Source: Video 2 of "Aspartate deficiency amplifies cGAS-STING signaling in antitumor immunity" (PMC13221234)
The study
The authors use aminooxyacetic acid (AOA), an aminotransferase inhibitor that lowers cellular aspartate, in human and mouse cell lines and mouse tumour models, and test how aspartate supply affects the cGAS-STING DNA-sensing pathway.

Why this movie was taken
It belongs with a 2D structured illumination microscopy (2D-SIM) experiment on mitochondrial DNA (mtDNA) and mitochondria under different treatments. This single-panel movie is labelled AOA; the other two videos are probably the comparison conditions. The available text does not state the cell line for this movie, the AOA dose or treatment time, or the dyes. From the experiment, red is most likely a mitochondrial label and green a DNA label (mtDNA), but this is inferred. The printed clock runs from 0 to 390 s over 14 frames, so about 30 s apart. Scale bar 1 µm.

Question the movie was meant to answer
In an AOA-treated cell, where is the green signal relative to the red-labelled mitochondria, does this change over time, and what do the mitochondria look like meanwhile?

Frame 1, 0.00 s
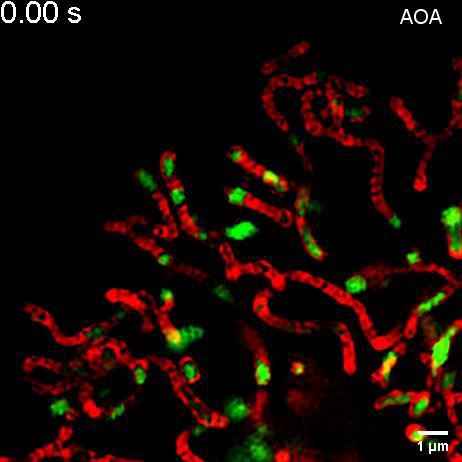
The system is the mitochondrial network in the thin edge of a cell, together with the DNA it carries. mtDNA normally sits in the matrix, packed by TFAM into nucleoids about 100 nm across and enclosed by two membranes. If it reaches the cytosol, cGAS can bind it and make cGAMP, which activates STING. AOA blocks aminotransferases, including the GOT enzymes that make aspartate and run the malate-aspartate shuttle, so the experiment asks whether mtDNA stays contained when aspartate is low.

At this first time point the mitochondria are mostly separate or sparsely branched tubules about 0.4 µm wide, some curled into loops. They are not wholesale fragmented. Fine dark gaps in the mitochondrial label probably reflect inner-membrane folding, with matrix between the cristae.

Much of the presumed mtDNA signal lies within tubules, often at their tips or in places where the mitochondrial label parts around it. Other bodies sit against a tubule or have no labelled membrane around them, including one about 1 µm long near the centre. These are far larger than single nucleoids, so they may be clustered or enlarged mtDNA. They could be extruded DNA, but also DNA in mitochondria that are poorly labelled or out of the focal plane; one frame cannot decide, nor show that AOA caused it.

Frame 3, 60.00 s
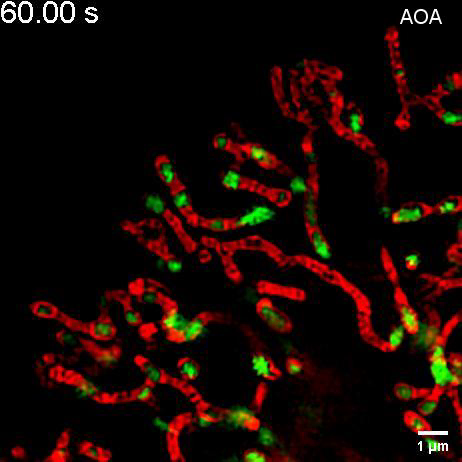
The mitochondria are moving and remodelling fast, and the presumed mtDNA bodies largely travel with them. This weakens the case that bodies without labelled membrane are free in the cytosol. The large central body, apparently isolated at 0 s, now caps a tubule carrying several smaller DNA foci. That tubule either reached it or was already joined by a segment too dim or out of focus to see. Another body, probably the same one followed near the cell interior, has membrane beside it at 0 s, almost none at 30 s, and a mitochondrial outline around it at 60 s.

The reverse also occurs: a body inside a tubule at 0 s now has label on only one side, so extrusion is still possible.

The curved mitochondrion below the long central tubule has given way to a short rod and an oval with DNA inside. Fission could do this, but 30 s steps cannot exclude movement or refocusing. Most of the network stays tubular, with no wholesale swelling or fragmentation.

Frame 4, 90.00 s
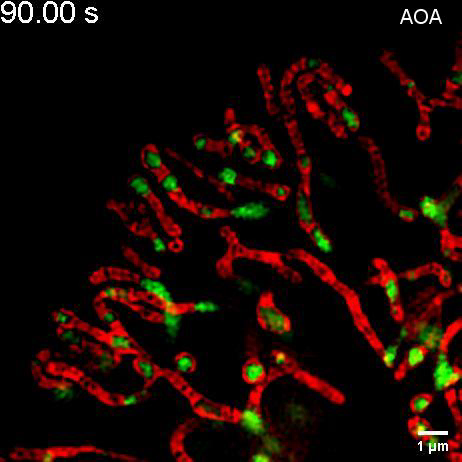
The presumed mtDNA bodies stay coupled to moving mitochondria, and some that looked exposed turn out to be enclosed. Near the cell interior, a body with membrane label on one side at 60 s, probably the same one, now has a complete ring around it. The case for its extrusion weakens; rotation or refocusing could explain the earlier gap. The large central body keeps its place at its tubule's tip, but still without a visible envelope.

The long central tubule straightens, as expected if motors or tension pull on it. A DNA focus sits at its end, but a thin strand also ties that focus to a neighbouring DNA cluster, so the focus may not belong to this tubule. The tubule now looks separated from the branched segment at a point that was narrow at 60 s, so fission is plausible, though these could be two touching tubules sliding apart.

Toward the cell edge, clustered DNA gives way to an elongated, largely unenclosed body lying across tubules, with another at a tubule tip. Rearrangement or release could produce this. The mitochondria remain mostly tubular.

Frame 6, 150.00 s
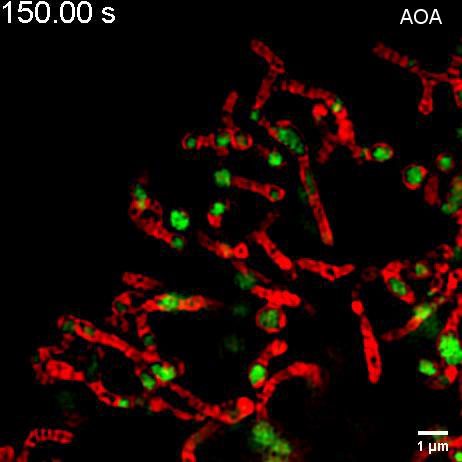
The mitochondria are now dividing, and presumed mtDNA is shared out unevenly. The long central tubule breaks midway by 120 s, and its halves lie about 1 µm apart by 150 s, the lower one ending in a bright bulb. This is the clearest fission so far, probably by Drp1 constriction. The earlier break from the branched segment is less secure, since the two looked joined again at 120 s. Neither half shows clear DNA signal, so this division separates membrane without visibly sharing DNA.

Containment varies. A DNA-bearing mitochondrion below the break goes from elongated to cup to closed ring about 1 µm across, consistent with rounding or swelling around its DNA. The elongated body toward the cell edge gives way to a compact one overlapping a tubule, weakening the case for its release. Conversely, a body rimmed at a tubule tip at 120 s stands without visible membrane at 150 s. It is a release candidate, though its envelope may be dim. The large central body fades in place to a faint blur at 120 s and is gone by 150 s, so it more likely left the focal plane than dispersed.

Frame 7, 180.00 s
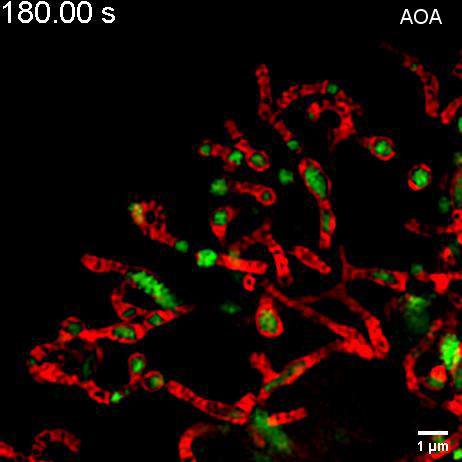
The mitochondria are now reconnecting as well as dividing. The lower half of the divided tubule, or a mitochondrion in its place, appears joined through thin, dim branches to a DNA-bearing neighbour and another long tubule. In other cells, the kinesin KIF5B draws such thin tubules from mitochondria, and their fusion builds the network (PMC7478960). That could explain a network appearing within 30 s, but crossing tubules or thin links moving into focus could look the same.

Containment still changes in both directions. The large elongated DNA body near the upper centre, only partly rimmed before, now lies within a nearly continuous envelope. The closed ring becomes a pear with DNA still inside, so its rounding was reversible rather than progressive swelling. Toward the cell edge, the compact body of 150 s gives way to a granular strip of DNA about 1.9 µm long, the largest body in view; tubules flank it without clearly enclosing it, so its containment is in doubt again. A small body beside the upper one loses its partial rim, and another still lies beyond a tubule tip without visible membrane. These remain release candidates, not proof of release.

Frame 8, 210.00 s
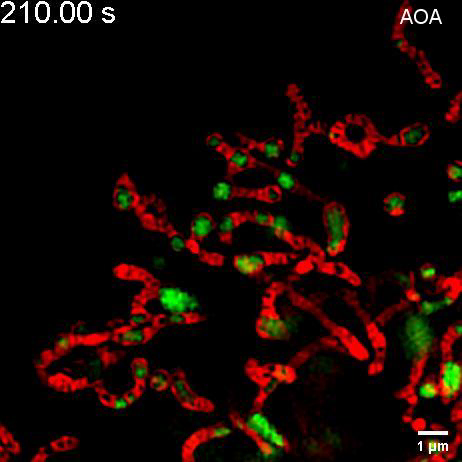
The network is rewiring, and membrane that was hard to see now links some presumed mtDNA to mitochondria. The small upper body that lost its rim at 180 s now sits on a thin, dim tubule running toward the elongated DNA-bearing mitochondrion. That makes it a weak release candidate, since a drawn-out or out-of-focus tubule could hold it without a visible rim. Pulling by motors, as known in other cells, could make such threads.

The junction reported at 180 s does not persist in that form: its triangular hub is gone, though two dim branches still leave one tubule. Brief fusion then separation fits, as do sliding or defocus. Above, the curved mitochondrion is replaced by a ring with a narrow link to a DNA-bearing neighbour, probably by curling or self-fusion; one such ring does not establish stress.

The body beyond the tubule tip and the large, now compact body toward the cell edge still lack visible envelopes, so release remains unresolved.

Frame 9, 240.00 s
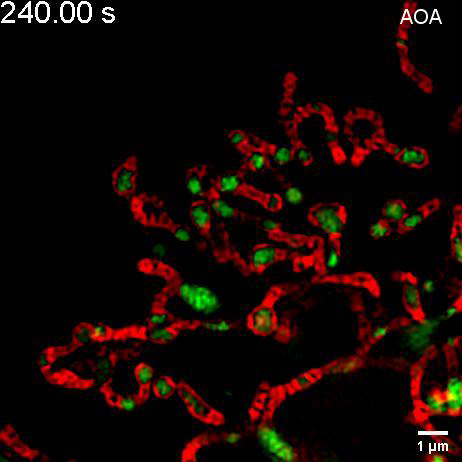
The lower network is rewiring again. The separate long tubules of 210 s give way to a near-continuous tubule carrying DNA foci, with a dim side branch toward its neighbour. Fusion is likely, but 30 s steps cannot exclude tubules sliding into contact or focus.

The upper ring opens into a horseshoe still linked to its DNA-bearing neighbour, so the circular shape is reversible, like the earlier pear. The elongated DNA-bearing mitochondrion has probably become a wide chamber and thin tail, with a large DNA mass above the neck and a small bright focus below. Early fission or pulling could split DNA this way; the lower focus is rimmed on only one side.

The large compact body toward the cell edge shifts about 0.8 µm with the adjacent tubule. That suggests attachment or a hidden envelope, though shared cytoplasmic flow could also carry it. A partly exposed body near the centre now appears ringed by membrane, whereas the small upper body looks bare again.

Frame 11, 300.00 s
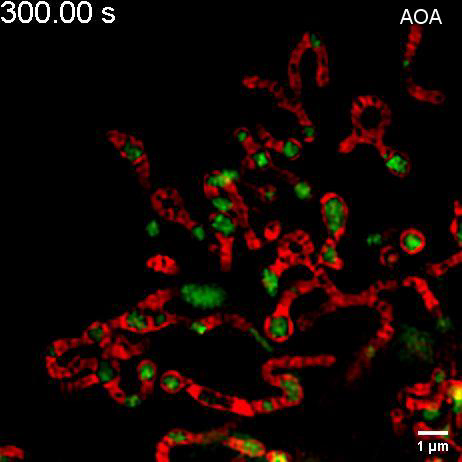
The mitochondria are pulled and rejoined, and presumed mtDNA is redistributed with them. Near the upper edge, an arched mitochondrion travels about 2.4 µm in 60 s, roughly 40 nm/s, with its bend leading and a DNA focus near the apex. A motor pulling from mid-tubule would explain this hairpin.

The lower tubule separates from its upper branches by 270 s, then folds into an S and appears joined end-to-end to a DNA-bearing neighbour. Fusion is likely, but contact alone is possible. The chamber's lower DNA focus now sits in its own membrane-rimmed bulb across a narrow neck, supporting partition inside one mitochondrion, not escape; division is not complete.

Elsewhere, a DNA body enclosed at 240 s protrudes from a tubule tip with little visible rim, a new release candidate. The large body toward the cell edge stays put as its neighbouring tubule breaks or leaves focus, which weakens my suggestion that they were attached; it still has no visible envelope.

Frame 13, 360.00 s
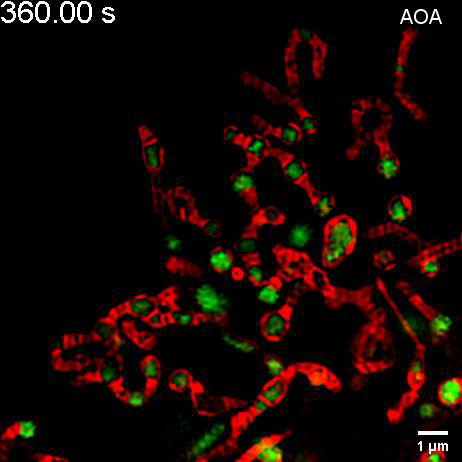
The network keeps rejoining, and several presumed mtDNA bodies end up better enclosed. The pinched chamber does not divide: its lower bulb draws up by 330 s, and by 360 s one smooth oval about 1.2 by 1.8 µm holds a broad DNA mass with a brighter patch at the lower end. Relaxation of the neck or re-fusion would explain this, so partition was reversible.

The small upper body now sits rimmed inside a tubule that continues to another DNA focus, which argues strongly against its release. The body protruding at a tubule tip stays there, little enclosed, as expected for a tethered bulb more than free DNA.

The branched mitochondrion straightens, then bends, its far end apparently curling into a broad ring. Nearby, a very thin, straight tubule leads to a DNA-bearing bulb, probably drawn out by a motor.

A blurred body near the chamber and the large body toward the cell edge lack visible envelopes; defocus or release could explain either.

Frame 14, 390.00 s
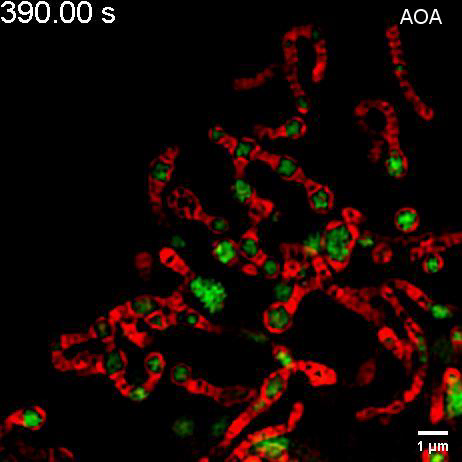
The mitochondria reverse more of their recent shape changes, and more of the presumed mtDNA proves enclosed. The thin, straight tubule becomes a longer, thicker, curved one. DNA foci are strung along it instead of sitting in the bulb, as expected if pulling eased and matrix flowed back. The broad ring gives way to straighter tubules, probably by uncurling or leaving focus. Near the upper edge, a DNA focus at a crossing tubule's end now appears to continue the hairpin's leg; fission plus fusion could cause this exchange, as could overlap.

Partly rimmed bodies to the right of the chamber and at the branched tubule's tip now have nearly complete rings. The large body toward the cell edge abuts a tubule but still has no envelope, and one tubule tip still carries exposed DNA.

Over 390 s, most presumed mtDNA stays in or beside dynamic, largely tubular mitochondria. Release is neither proven nor excluded, and AOA's effect needs the comparison movies.

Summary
Mitochondria carry their DNA in the matrix while motors, fission and fusion reshape them; mtDNA reaching the cytosol could activate cGAS-STING. At 0 s the AOA-treated cell has mostly slender, sparsely branched tubules with presumed mtDNA inside, at their tips or beside them. By 60-90 s most of these DNA bodies move with mitochondria. A long central tubule probably divides by 120 s, and its halves are apart by 150 s. From 180 s changing junctions suggest fusion, although crossing or refocusing could mimic it. An upper mitochondrion curls into a ring at 210 s, opens at 240 s, is nearly closed again at 300 s and is hook-shaped at 390 s. Another chamber pinches around two DNA masses at 300 s but is one oval by 360 s. Tubule width becomes more uneven, but the number of DNA-filled bulbs shows no steady rise: 11-12 in the first 30 s, then 14-20. The network does not fragment wholesale.

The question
The movie answers this partly. If the labels are as inferred, most presumed mtDNA lies inside mitochondria or touches them, and the relationship changes within 30-60 s. Several bodies that looked exposed were later rimmed, such as the small upper one (bare at 240 s, enclosed at 360 s). In every frame 3-11 of about 28-42 bodies have label around less than half their edge (0-6 if faint label counts), without a trend, so no progressive release is visible. In the untreated (Mock) movie no body looks this exposed in any frame. After ABT-737+S63845, which opens BAX/BAK pores that extrude inner membrane and mtDNA (PMC6120664), mitochondria are mostly round and exposed bodies rise from about 9 of 32 to 15 of 18. The AOA cell lies between: more exposed DNA than Mock, but mobile tubules rather than that rounded state. With one cell each, and more defocus here, this does not prove that AOA causes release.

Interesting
1. Exposed DNA without rounding argues against widespread BAX/BAK-type collapse in this cell, but not against release. Pyrimidine shortage, plausible when aspartate falls, can trigger mtDNA signalling through VDAC without BAX/BAK and without visible cytosolic nucleoids (PMC8144018). I am fairly confident of the shape difference, not of any route. Uridine or aspartate rescue, VBIT-4 and BAX/BAK loss, with cGAS readout, would separate them.

2. The body toward the cell edge, about 1.0-1.4 µm long, lacks a visible envelope from 210 to 390 s. Its area (about 0.55-0.85 µm²) resembles the largest enclosed DNA masses in Mock, so exposure rather than size sets it apart. It could be clustered mtDNA in a poorly labelled mitochondrion, DNA in a lysosome, or released DNA. TFAM, TOM20, LAMP1 and cGAS staining, or correlative electron microscopy, could decide.

3. DNA-filled bulbs and slowly increasing width unevenness also occur in Mock, so beading need not reflect AOA; pearling or light or dye stress could contribute. The chamber's two DNA masses becoming one (300-360 s) suggests constriction can sort DNA without committing to division. I am moderately sure it is one mitochondrion. Faster 3D imaging with Drp1 and lower light doses would test both.

